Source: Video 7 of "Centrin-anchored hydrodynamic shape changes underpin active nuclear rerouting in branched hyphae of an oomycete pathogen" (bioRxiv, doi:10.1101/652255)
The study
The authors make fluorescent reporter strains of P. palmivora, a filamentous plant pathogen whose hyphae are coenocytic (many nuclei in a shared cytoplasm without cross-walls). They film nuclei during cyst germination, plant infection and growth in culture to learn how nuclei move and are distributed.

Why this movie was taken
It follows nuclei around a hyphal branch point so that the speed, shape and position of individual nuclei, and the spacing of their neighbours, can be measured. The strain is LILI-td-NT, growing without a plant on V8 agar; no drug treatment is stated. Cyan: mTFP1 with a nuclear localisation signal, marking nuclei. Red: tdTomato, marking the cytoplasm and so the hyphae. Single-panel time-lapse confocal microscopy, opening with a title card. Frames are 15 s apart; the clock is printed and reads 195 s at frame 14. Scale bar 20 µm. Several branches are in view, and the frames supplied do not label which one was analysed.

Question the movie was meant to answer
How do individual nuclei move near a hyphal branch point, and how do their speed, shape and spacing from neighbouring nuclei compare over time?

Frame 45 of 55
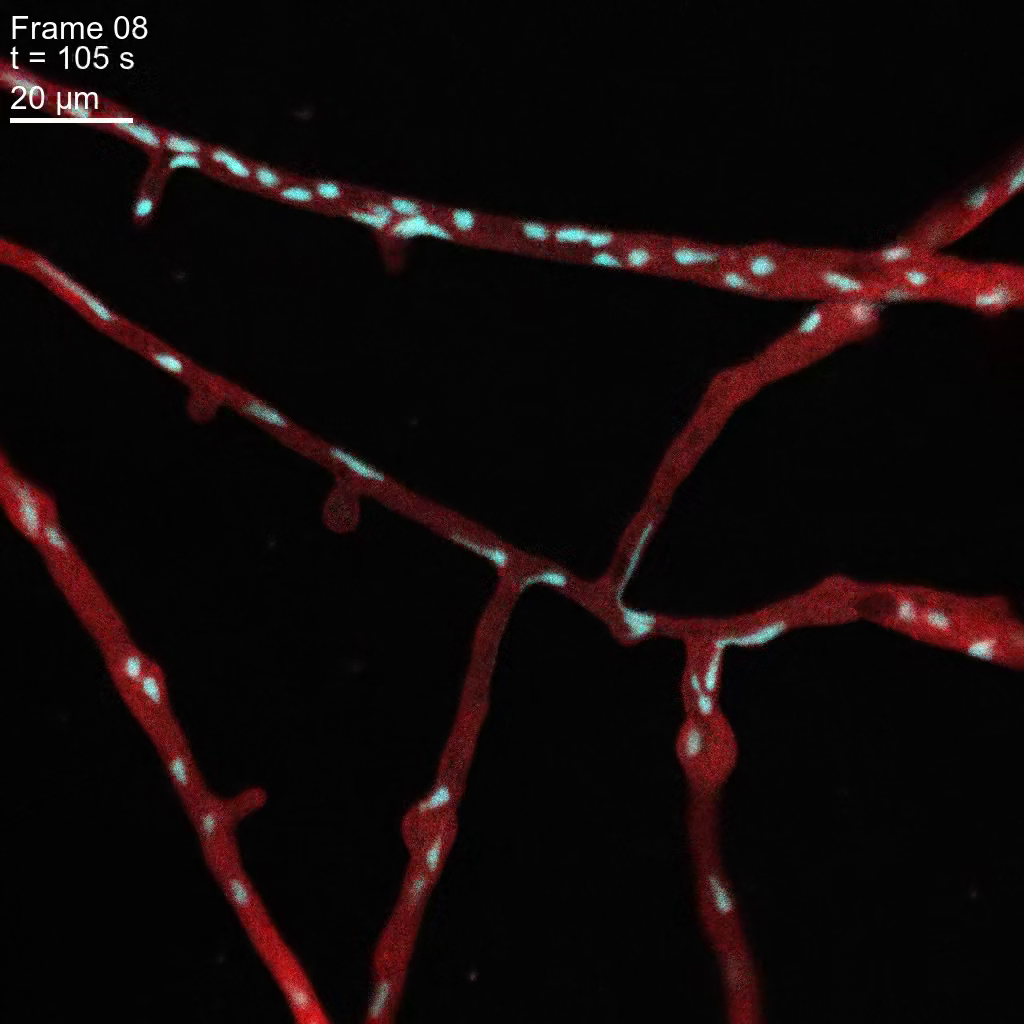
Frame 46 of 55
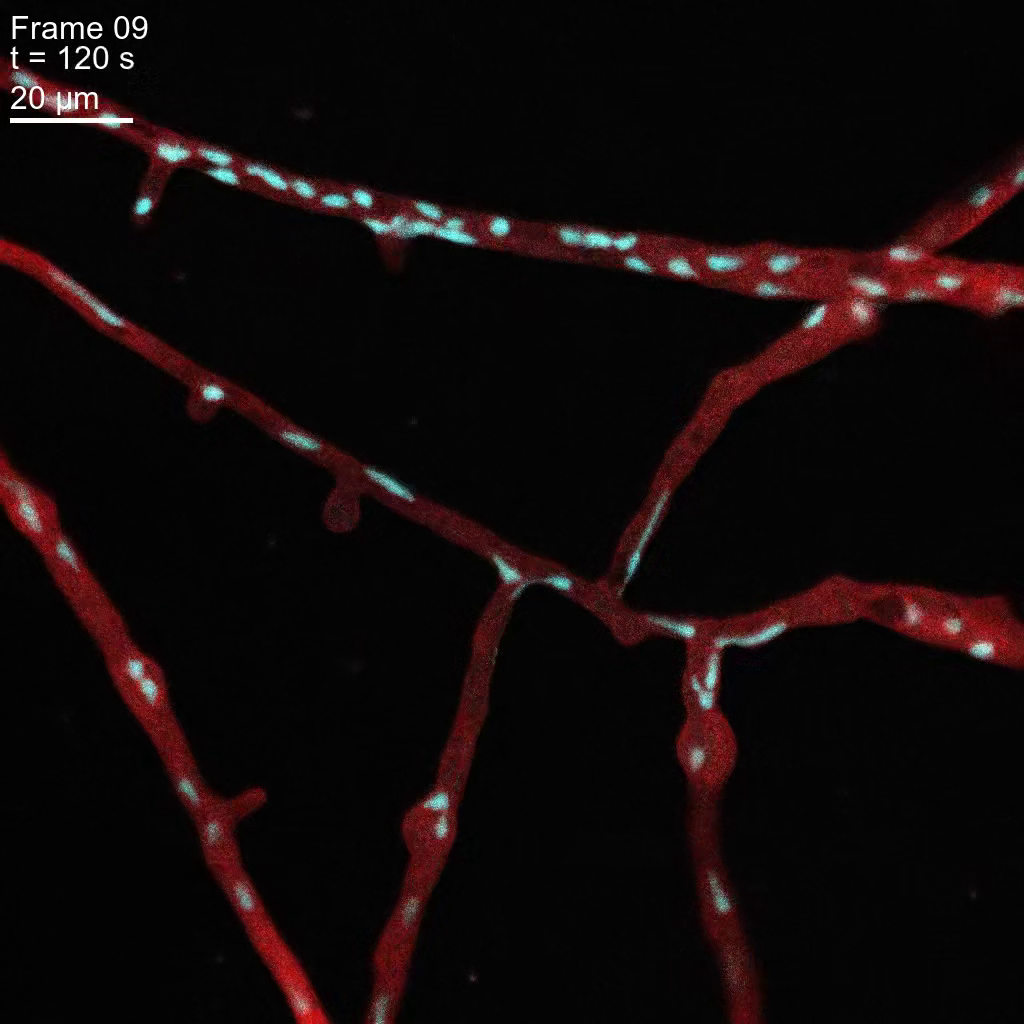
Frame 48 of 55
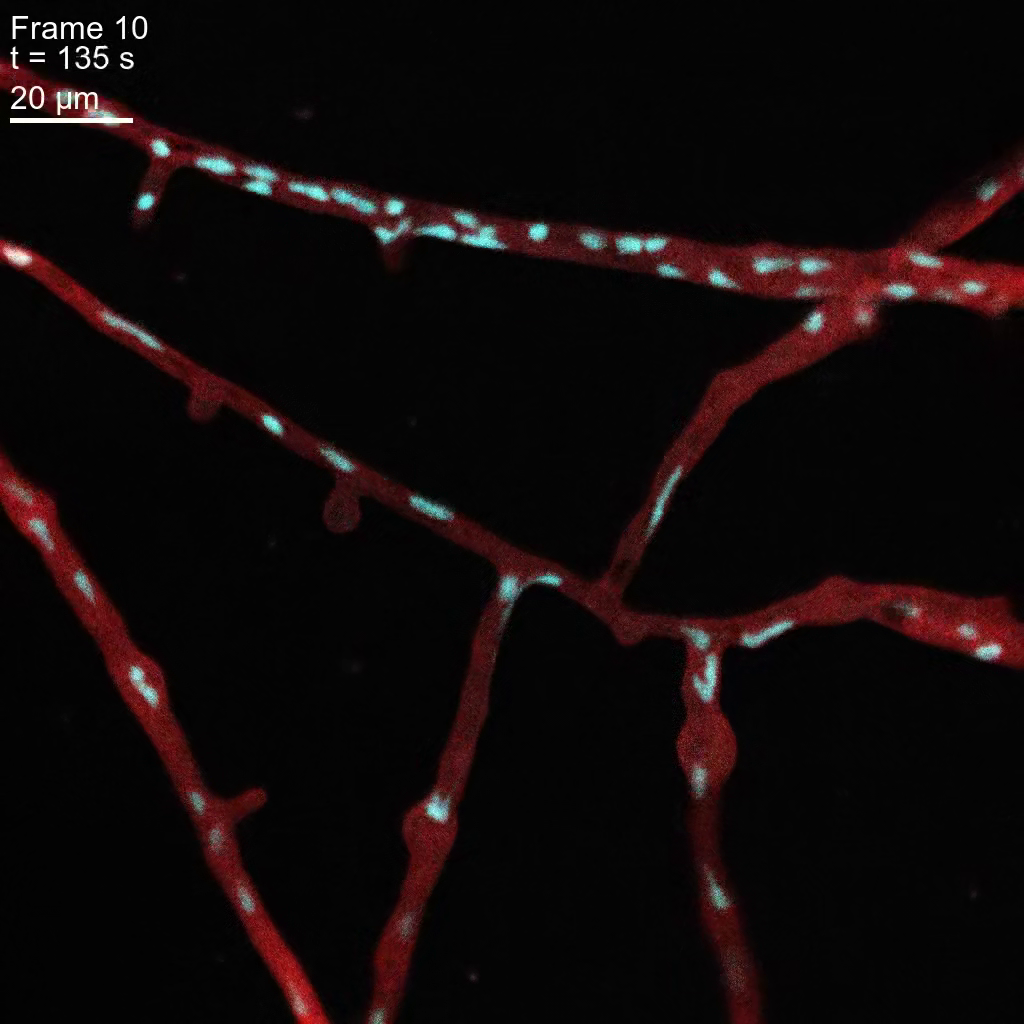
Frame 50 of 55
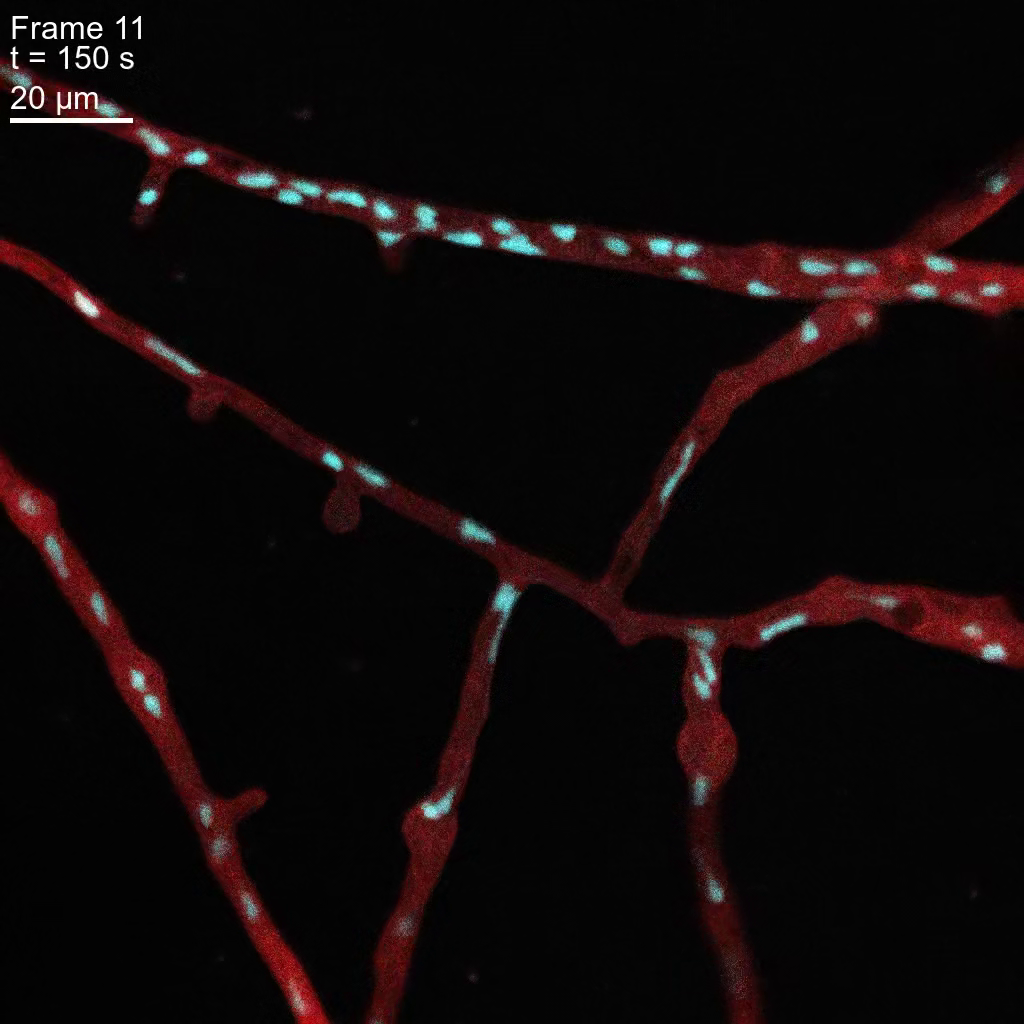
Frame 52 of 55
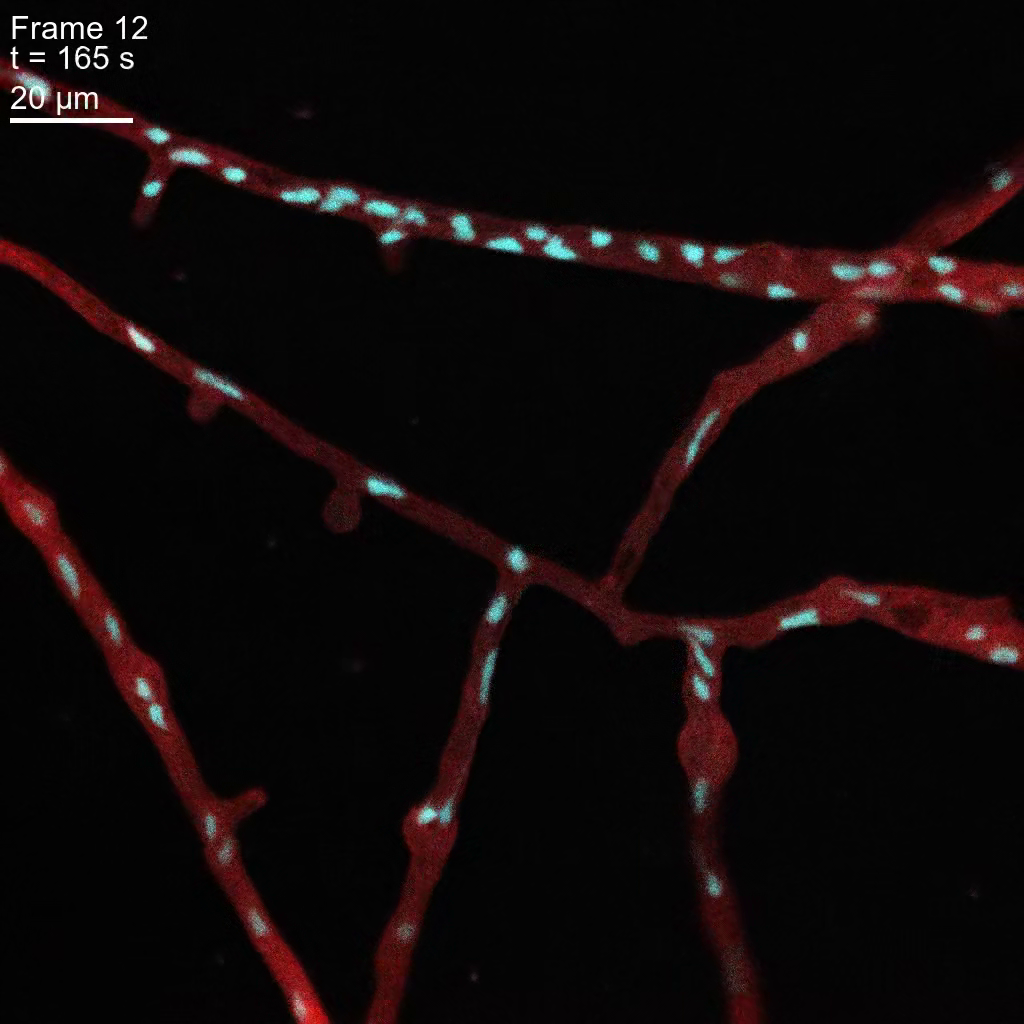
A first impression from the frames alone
A nucleus backs up about 10 µm while a vacuole-like body in the same tube drifts forward. From about 120 s a nucleus beside the region lacking tdTomato moves back toward the junction for several intervals, roughly 10 µm in total. It becomes elongated, with its thin end pointing back. The dark body moves the other way, about 14 µm from 75 to 195 s (my estimate, near 0.1 µm/s), and another nucleus advances until the two meet at the shoulder of the hypha. The notes record one opposed step but did not use the dark body as a rough internal flow tracer. Sustained opposite motion makes simple one-way flow a poor explanation and suggests a directed pull on the nucleus. The vacuole could itself be motor-driven or partly anchored, and a recirculating eddy remains possible.

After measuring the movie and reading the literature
One nucleus moves backward past a forward-drifting vacuole-like body
In one hypha of the oomycete Phytophthora palmivora, one nucleus stops drifting forward, grows a thin tip pointing backward and travels about 11 µm upstream past a dark vacuole-like body, a single example of the "active" nuclear movement the source paper already describes.

What cannot be tested comes first. The frames are 15 s apart and show no depth, microtubules, centrosomes or inert tracer, so neither the force on the nucleus nor its identity through the turn can be proved. My benomyl check did not show fewer reversals with the drug: 91 of 591 tracks flagged against 12 of 93 in DMSO, or 68 of 474 against 2 of 48 at a stricter threshold. The tracker makes false reversals at this sampling, so that check decides nothing.

What is seen is one nucleus in one hypha. It drifts forward about 7 µm, halts beside a round region lacking tdTomato, then moves 10.8 µm back toward the junction in three steps, slowing from 0.31 to 0.17 µm/s, and meets a nucleus coming the other way. It lengthens from 3.7 to 7.2 µm with a thin tail upstream. Drift is below 0.4 µm. The first reader's observation stands as described for the nucleus.

The dark body is a weaker marker than claimed: about 10 µm forward, not 14, and only about 1.1 µm during the last two backward steps. The better evidence against plain one-way flow is the upstream nucleus advancing at 0.2-0.3 µm/s meanwhile. Evidence on the other side: the downstream nucleus jumps back 3 µm once, cyan signal halves at 135 s before recovering fully, and the leading edge jumps 8 µm in the next interval. Red-texture matching could neither show nor exclude backflow at the shoulder.

The behaviour is what the source paper is about. It reports 6 of 70 nuclei moving against the flow (Fig 4B), the stretched end leading, centrin at a leading tip (Fig 7F), fewer stretched nuclei with benomyl (Fig 6E), and proposes that an empty segment upstream triggers retrograde movement (Fig 8A). This nucleus had about 19 µm of empty hypha behind it. In Video 5, at 4.5 s, 9 of 185 tracks were flagged, of which by eye one is a clear tip-first retreat and one probable.

Fig 5 uses this very movie but follows three other nuclei, and the mBio version adds nothing on this one. I put the paper's active retrograde movement at about 75% for this nucleus, backflow around the body at about 12%, and a swap of two nuclei at about 12%. The mechanism is inferred from the paper. The finding is real as a single track and ordinary for this paper.

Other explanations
(1) Local backflow or exchange flow around the dark body, about 12%. For: reversal starts as the two overlap (120-135 s); the body slows; the downstream nucleus jumps back about 3 µm once. Against: the upstream nucleus moves forward nearby; the backing nucleus keeps going after the two are clear of each other (by 165 s), so 15-30 s beyond contact. Block matching of red texture found no reliable backward flow, but it is a weak test: it follows the dark body itself well (+4 to +13 px), while at the shoulder it gives about 0 with low correlation during the reversal, and nuclei were not masked. Backflow is therefore not excluded.
(2) Two nuclei at different depths, one fading and one appearing, about 12%. For: integrated cyan fell 56% by 135 s and the edge then jumped 8 µm; thinning Video 5 to 13.5 s raised flagged reversals from 9 of 185 to 24 of 80 tracks, so this sampling does create false reversals in an automatic tracker. Against: a single object in every frame, intermediate shape and position at 135 s, equal brightness before and after, and three successive backward steps.
(3) Drift, splice or clock fault, <1%: drift <0.4 µm. Figure and movie clocks seem offset by one frame, which changes no step.

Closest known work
PMC6775453 (opened by keyword passages): the published mBio version of the source. Same: stretched nuclei moving against mass flow toward nucleus-depleted segments, centrosome leading, reduced by benomyl, same branch-point movie. Different: this nucleus is not tracked, and flow is judged from neighbouring nuclei with no vacuole-like body as a reference. Left as new: one untracked instance plus a rough, partly stalled flow marker. Other search hits (PMC7600787, PMC2694278) were seen as titles and openings only, not opened.

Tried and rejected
Gaussian fit of the dark body hit its bounds, replaced by a threshold centroid. Interval regularity by profile correlation: upper thin hypha gave near-zero shifts though nuclei visibly move, so the test fails its own control; left hypha shifts were larger late (2.1-3.0 µm) than early (0.2-1.5 µm), so unequal intervals are not excluded by my test, although Fig 5J shows no such rise. 'Steady, 14 µm' for the body rejected. Automatic reversal counts at about 13-15 s are unreliable: 9 of 39 and 12 of 45 tracks flagged in Video 7, unchecked by eye, and false flags rise on thinning Video 5. Benomyl as an absence control: a first run failed; the second gave 12 of 93 or 2 of 48 flagged tracks in DMSO and 91 of 591 or 68 of 474 in benomyl, depending on threshold. That does not show fewer reversals with benomyl, and given the false flags it decides nothing; the DMSO set also included one non-movie frame. Tracer particles, z-stacks and labelled microtubules cannot be had from these files.

